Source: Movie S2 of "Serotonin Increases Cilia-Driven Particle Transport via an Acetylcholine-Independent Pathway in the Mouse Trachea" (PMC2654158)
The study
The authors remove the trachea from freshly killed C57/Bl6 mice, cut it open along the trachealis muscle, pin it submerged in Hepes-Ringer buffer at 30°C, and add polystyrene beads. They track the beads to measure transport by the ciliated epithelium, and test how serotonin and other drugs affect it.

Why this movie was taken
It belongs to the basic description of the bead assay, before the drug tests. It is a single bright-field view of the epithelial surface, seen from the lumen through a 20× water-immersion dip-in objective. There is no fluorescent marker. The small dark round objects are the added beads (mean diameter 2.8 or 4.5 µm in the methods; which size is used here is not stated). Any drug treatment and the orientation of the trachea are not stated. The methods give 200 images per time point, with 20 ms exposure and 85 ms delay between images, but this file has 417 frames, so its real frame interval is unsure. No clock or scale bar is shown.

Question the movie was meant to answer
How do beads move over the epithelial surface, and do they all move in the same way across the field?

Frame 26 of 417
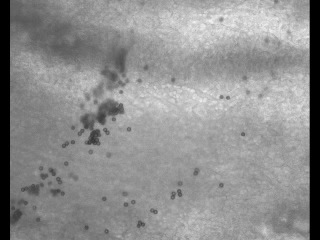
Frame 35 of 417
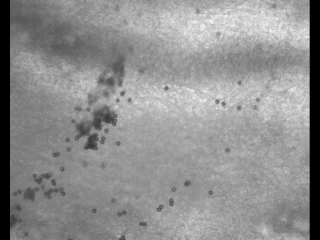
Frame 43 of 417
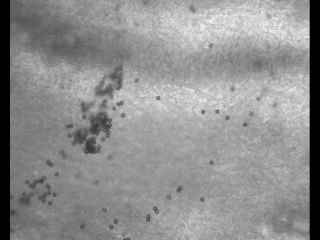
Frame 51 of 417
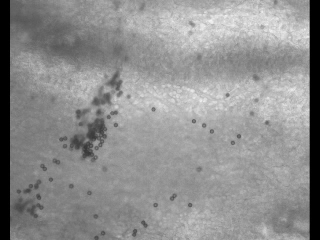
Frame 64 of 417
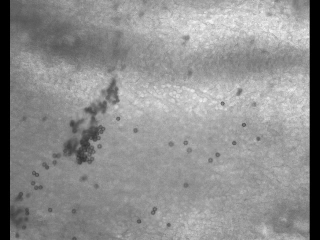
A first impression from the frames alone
A sharply bounded slow patch delays successive beads and then releases them. Seen: about 20 beads and small groups slow here in turn to roughly half the speed of their flanks, then more than double their speed on leaving. Paired beads leave one at a time, and beads passing on either side cross faster, so the delay belongs to the place rather than to the bead. After about frame 357 no bead crosses it, so its persistence to the end is untested. Inference: a cluster of non-ciliated or misaligned cells, or adhesive surface material. Beads there are unusually sharp, so they may simply ride closer to the surface in slower flow.

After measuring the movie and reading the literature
A fixed slow spot on the airway surface
On one mouse windpipe, all 12 beads that crossed the middle of one spot a few cells wide and were seen leaving it roughly doubled or tripled their speed as they left, perhaps because that spot has few or poorly working cilia, though neither the cilia nor the beads' height above the surface could be seen.

What is untested comes first: nothing in this movie shows cilia, bead height above the cells, or surface mucus, so the cause of the slow spot cannot be settled. The only attempt at a beating signal, pixel flicker, had no positive control and pointed, if anywhere, the wrong way.

The slow spot itself is real. The file holds 200 distinct images, shown two or three times each. In the middle lane of the spot, 12 of the 12 tracks that could be followed out sped up at least 1.89-fold and 11 at least 2-fold. In a lane almost twice as wide only 15 of 20 sped up 1.5-fold or more, and two hardly changed, so the effect is narrow. Release happens at nearly one place in 20 tracks across frames 38-359, and 18 of 20 briefly overshoot. All but one of 21 core tracks are slower than all 10 near-flank tracks, but only four of those are on the left.

The first reader overstated several points. Beads arrive already slowed, so entry is a modest drop; 9 of 21 core tracks are above half the right-flank speed; clusters can leave together. The spot is not unique: about 6% of test spots release beads as strongly, including a stronger one near (267,35). Movie S1 shows no convincing case.

Could beads simply be lower or on a slope? I first thought focus was unchanged on release. A paired test corrects that: there is a small, consistent shift (20 tracks). But among isolated beads of matched focus, 11 core tracks move at 1.7 and 51 nearby tracks at 5.3, none as slow, and downstream focus drifts far more with no comparable slowing. This makes foreshortening unlikely and a height effect less likely, without excluding it, since the cell surface itself may sit at different depths.

A patch with missing, weak or misaligned cilia is the best single guess (about 55%), because the paper's scanning micrographs of other tissue show ciliated clumps and gaps of this size (Fig. 2A). Thin mucus (about 20%; Fig. 2B shows patches) and lower-riding beads (about 18%) remain open.

The paper plots only mean speed over time (Figs 3-6) and does not report the spot. The nearest paper opened, PMC5799192, already states that beads stay immobile where ciliated cells are lacking in human cultures. What is left is a well-tracked native-tissue example from one trachea: a narrow slow lane with a fixed release edge, cause unproven.

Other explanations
1. Beads ride a little lower, in slower flow, about 0.18. FOR: the small significant focus shift (20 paired tracks) and sharpest beads here. AGAINST: at matched focus 0 of 51 nearby tracks are as slow; sharpness does not predict speed within the core (rho -0.005, n=21). Not excluded, because height above the surface was not measured.
2. Thin residual mucus or sticky surface, about 0.2. FOR: Fig. 2B shows mucus patches of this size and the authors say this movie contains mucus. AGAINST: no bead is stopped, nothing accumulates, a group of four passes intact, no mucus visible. Transparent mucus untested.
3. Foreshortening, about 0.03: 4.6 to 1.8 needs about 67 degrees of slope and a large depth change; the focus shift is small. May contribute to the earlier dip at y 72-82, where focus changes.
4. Tracking or playback artefact, <0.02: repeats removed, drift zero, slow and fast beads coexist in single images.
5. Crowding, <0.03: isolated beads alone give 1.80 (16 tracks).

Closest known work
Nearest opened: PMC5799192 (passages), washed human bronchial cultures with 1-um beads: 'In areas lacking of ciliated cells the beads remain immobile, while elsewhere many beads present a net motion'. Same: local ciliation sets local bead motion. Differs: culture, immobile rather than slowed, cilia actually seen. What is left as new: only that successive beads in native mouse trachea show a stable slow lane with a fixed release edge (12 of 12 central tracks) and overshoot (18 of 20); the ciliary cause is not added.
PMC12779159 (passages): simulation of clumped cilia giving patchy flow; it cites Ramirez-San Juan 2020 for patchy ciliation in mouse trachea, which I could not open.
PMC8008965 (passages): mouse trachea bead tracks, wild type 46.8 um/s, averaged measures; no slow spot in passages read.
PMC5145217 (passages): same assay, no passage on local heterogeneity found.
PMC2654158 (read whole): Fig. 2 shows patchy ciliation in this preparation.

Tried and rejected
Tracking all 417 file frames broke tracks at the exit; redone on 200 distinct images. My first statement that focus is the same inside the patch and after exit was rejected by the paired test and replaced by a matched-focus test. Sharp focus as a general cause of slowness is not supported: outside the core sharper beads are faster (edge rho 0.30). Flicker as a beating signal: uninformative, and at face value contrary. Brightness does not usefully predict speed (rho -0.08); texture weakly (rho -0.25), with slower beads over stronger texture. Fold-wide slowing does not explain the patch: at y 100-115 speed is 2.2 in the patch but 4.4 and 3.5 further right on the fold.

